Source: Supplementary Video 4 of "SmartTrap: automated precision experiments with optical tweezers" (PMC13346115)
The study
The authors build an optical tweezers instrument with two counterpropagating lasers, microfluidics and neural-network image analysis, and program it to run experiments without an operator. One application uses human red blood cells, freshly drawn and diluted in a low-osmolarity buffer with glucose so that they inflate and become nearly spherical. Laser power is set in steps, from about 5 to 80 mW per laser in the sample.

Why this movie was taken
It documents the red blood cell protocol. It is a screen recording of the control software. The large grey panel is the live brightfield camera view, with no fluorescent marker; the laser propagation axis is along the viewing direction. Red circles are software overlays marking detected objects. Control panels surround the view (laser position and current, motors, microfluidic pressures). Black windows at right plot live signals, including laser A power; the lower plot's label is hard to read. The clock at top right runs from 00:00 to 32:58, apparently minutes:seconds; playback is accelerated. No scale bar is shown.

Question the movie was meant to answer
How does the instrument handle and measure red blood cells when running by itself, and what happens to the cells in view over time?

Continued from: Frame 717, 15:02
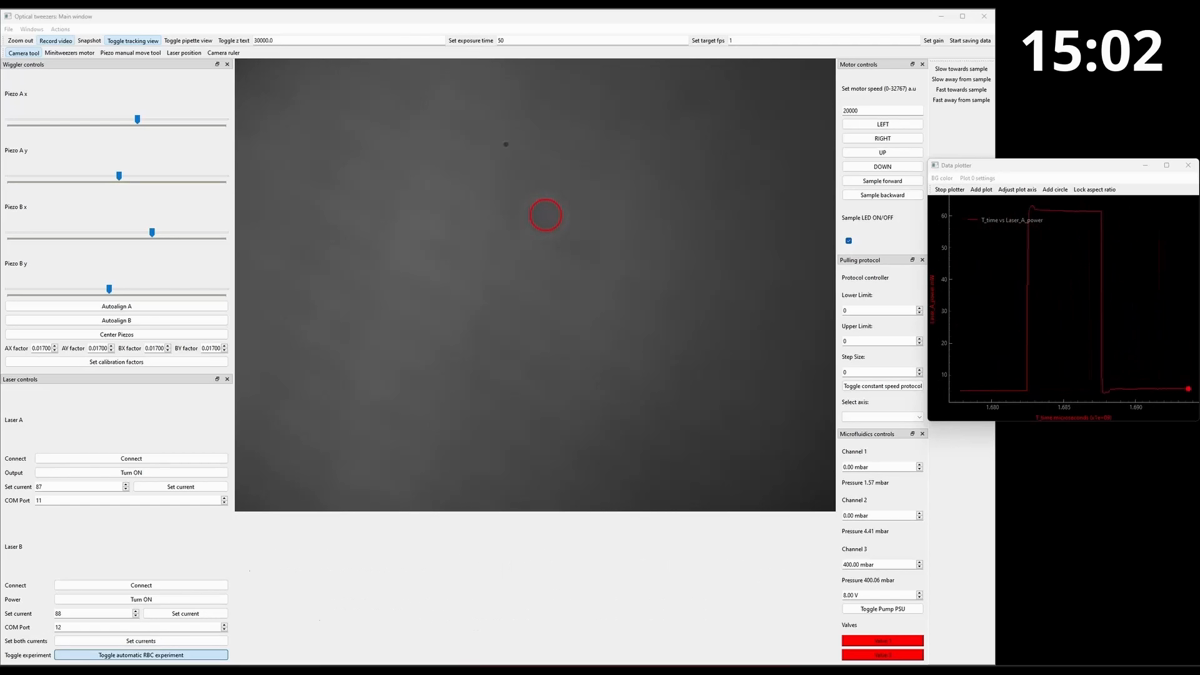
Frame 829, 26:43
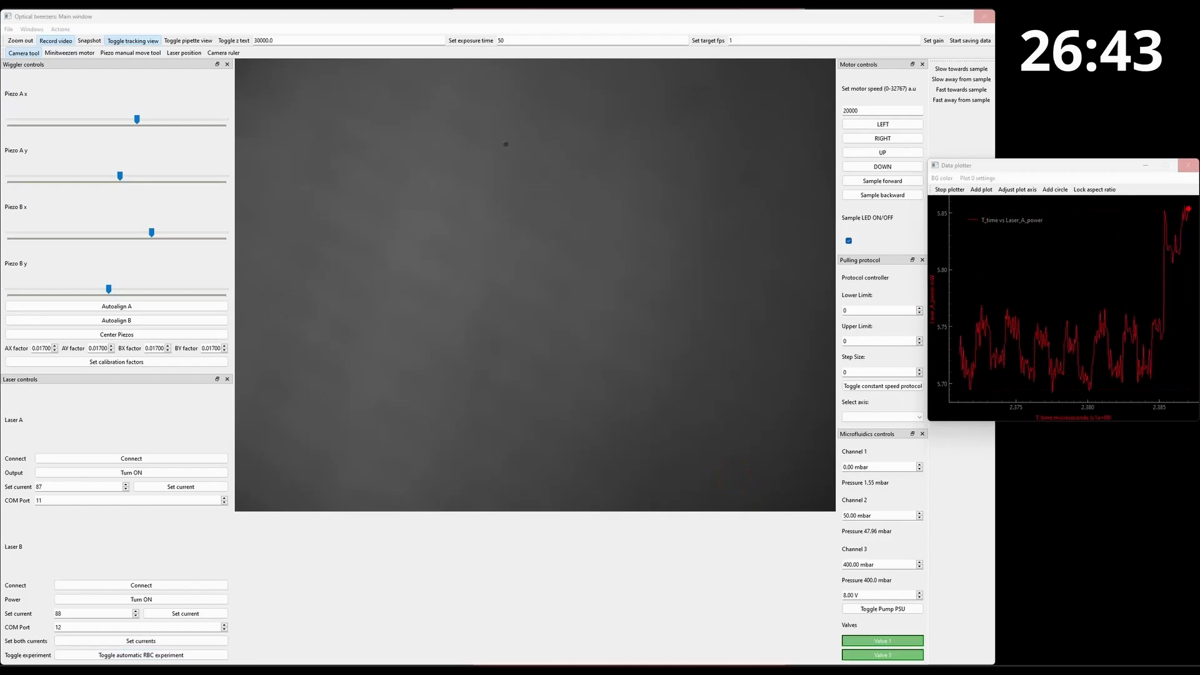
A red blood cell has just been washed from the trap, ending the last of four complete series that followed the pale cell. The pale cell took its 82 mW pull at about 15:08, looked unchanged at 15:27 and was gone by 15:37; laser A rose only about 0.06 mW, half the usual step, so it scattered weakly, as low haemoglobin or poor alignment would allow. The next cell, held from 16:27, shows no narrowing even about three seconds into 82 mW at 17:42. Another, held from 18:22, looks slightly oval at 19:22, about 7.6 by 6.5 µm, so not every cell is a perfect sphere. After one arrival held only about two seconds near 21:08, a third full series runs from 21:42 to 23:07.

The last cell, held from 25:03, starts large, near 3.24 µm. Its outline is unchanged through 41 mW, but rests at about 3.15 µm after 61 mW and 3.07 µm after 82 mW, a 5% narrowing still present at 26:28. It also darkens slightly. Skeletal creep, water loss that concentrates haemoglobin, or a focus shift could each explain this.

Now the valves are open, channel 2 is near 48 mbar, no cell is detected, and laser A has risen about 0.1 mW, as expected when drag removes a scattering cell. The power baseline has been about 0.5 mW higher since the last pull ended, without a known cause.

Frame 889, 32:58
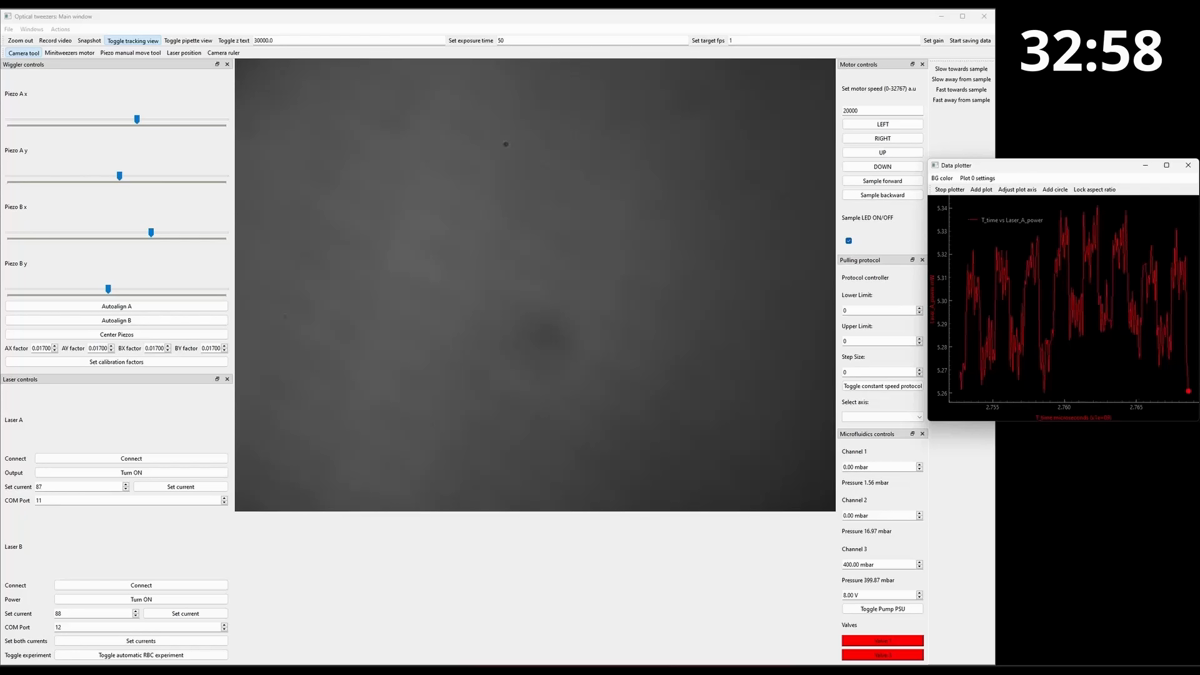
The trap is empty again, after one misfit cell was discarded and one more red blood cell was stretched through the full series. At about 28:00 a 10.5 mW pull acts while no cell body is visible at the trap site. From 28:23 to 29:13 an elongated cell sits there, about 7.9 by 4.8 µm, while laser A settles about 0.07 mW lower. It is detected only intermittently, by a circle that fits it poorly; it receives no pull while it is held, and is gone at 29:23 as the valves open. It is probably an incompletely swollen red cell seen edge-on: disc-shaped red cells are known to turn their plane parallel to the beam axis (PMC9867239). A second 10.5 mW pull near 30:20 leaves no cell in view either.

The last cell is bright and blurred at 30:53 as it approaches, then dark and round by 31:03 as laser A drops about 0.1 mW, fitting movement into focus on capture. It takes 10.5, 20.5, 41, 61 and 82 mW pulls, and is seen under the last at 32:18, round and trapped. Its outline falls from about 3.01 to 2.92 µm after the 41 mW pull and stays there, so about 3% does not recover at 5 mW; creep, water loss or focus could explain it.

At 32:43 the valves open, laser A jumps up and the cell is gone, so drag cleared it; channel 2 is still falling, near 17 mbar, with the valves now shut.

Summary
Each red blood cell behaves as a haemoglobin-filled, osmotically swollen sac whose spectrin network resists optical pulling. Opposed beams hold it at about 5 mW, then stretch it along the view in five-second steps of about 10.5, 20.5, 41, 61 and 82 mW, with ten-second rests. Narrowing across the beams is the only visible readout.

The first cell, held from 00:00, met 20.5 mW by 00:09, 41 mW by 00:22 and about 82 mW by 00:53. Its radius stayed near 3.2–3.3 µm, fell only about 1% at the top load, and was back at its resting value at 01:12. Flow removed it between 01:16 and 01:17.

A second cell (02:09–03:56) narrowed more clearly, from 3.03 to 2.95 µm at 61 mW and 3.01 to 2.91 at 82 mW, with incomplete recovery after the last pull. A third (captured near 05:08, gone at 06:48) narrowed 3–4% at 61 and 82 mW and recovered. In all, eleven cells went through the full series. Some pulls (12:17–12:42, near 28:00 and 30:20) acted when no cell was visible in the trap, and an elongated cell (28:23–29:13) was discarded without being stretched while held. No rupture was seen, and the trap was empty at 32:58. Elastic spectrin recoil fits most of these responses but was not imaged.

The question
The movie answers this partly. It clearly shows the handling cycle: capture, stepped stretching with rests (00:00–01:12), clearance by flow about twenty seconds after the last pull (01:17, 03:56, 32:43) and repetition. A cell's arrival and departure also shift the laser A reading, by about 0.1 mW, giving a check that shows several detections were false.

The cell response is less uniform. Narrowing is up to about 4–5% at 61 mW or more, undetectable at 20.5 mW in the first cell (00:09), and absent at 82 mW in one later cell (17:42). Some cells recover fully and others do not. Elongation is hidden along the view, and the radius plot is absent from 10:52, leaving only the detection outline. The automatic toggle goes off with flushes and searches and returns when a candidate is detected, so its state in the last frame does not mean manual control. However, the raised channel 3 pressure and missing plot window at 10:52 suggest that a person adjusted the setup once. Stiffness and population statistics are not measured here.

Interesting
1. Cells respond differently to the same load. The first (3.24 µm) narrowed about 1% at 82 mW, the third (3.05–3.1 µm) 3–4%, and a later one (3.1 µm, 17:42) not detectably. Size alone does not explain this, so membrane tension, haemoglobin content or cell age may matter; confidence is low with noisy tracking. Comparing narrowing with swelling in many cells, with and without spectrin-weakening treatment, would test it.

2. Several cells stayed narrower after strong pulls: the second by about 2%, the fifth by 4–5% (11:27), one at 26:28 by 5% and the last by 3%, while the first and third recovered. Some also darkened, which water loss would produce by concentrating haemoglobin, but a shift in focus could mimic both, so confidence is moderate that the outline shrank and low about why. Other work reports that repeated stretching stiffens red cells and slows their recovery (PMC13406642). Unstretched trapped controls and side-view imaging would separate these causes.

3. One cell (13:47–15:27) was about half as dark as the others and changed laser A by only about half as much. It may have held less haemoglobin, although defocus or poor alignment remains possible. Measuring haemoglobin cell by cell before stretching would test this and show whether such cells should be excluded.

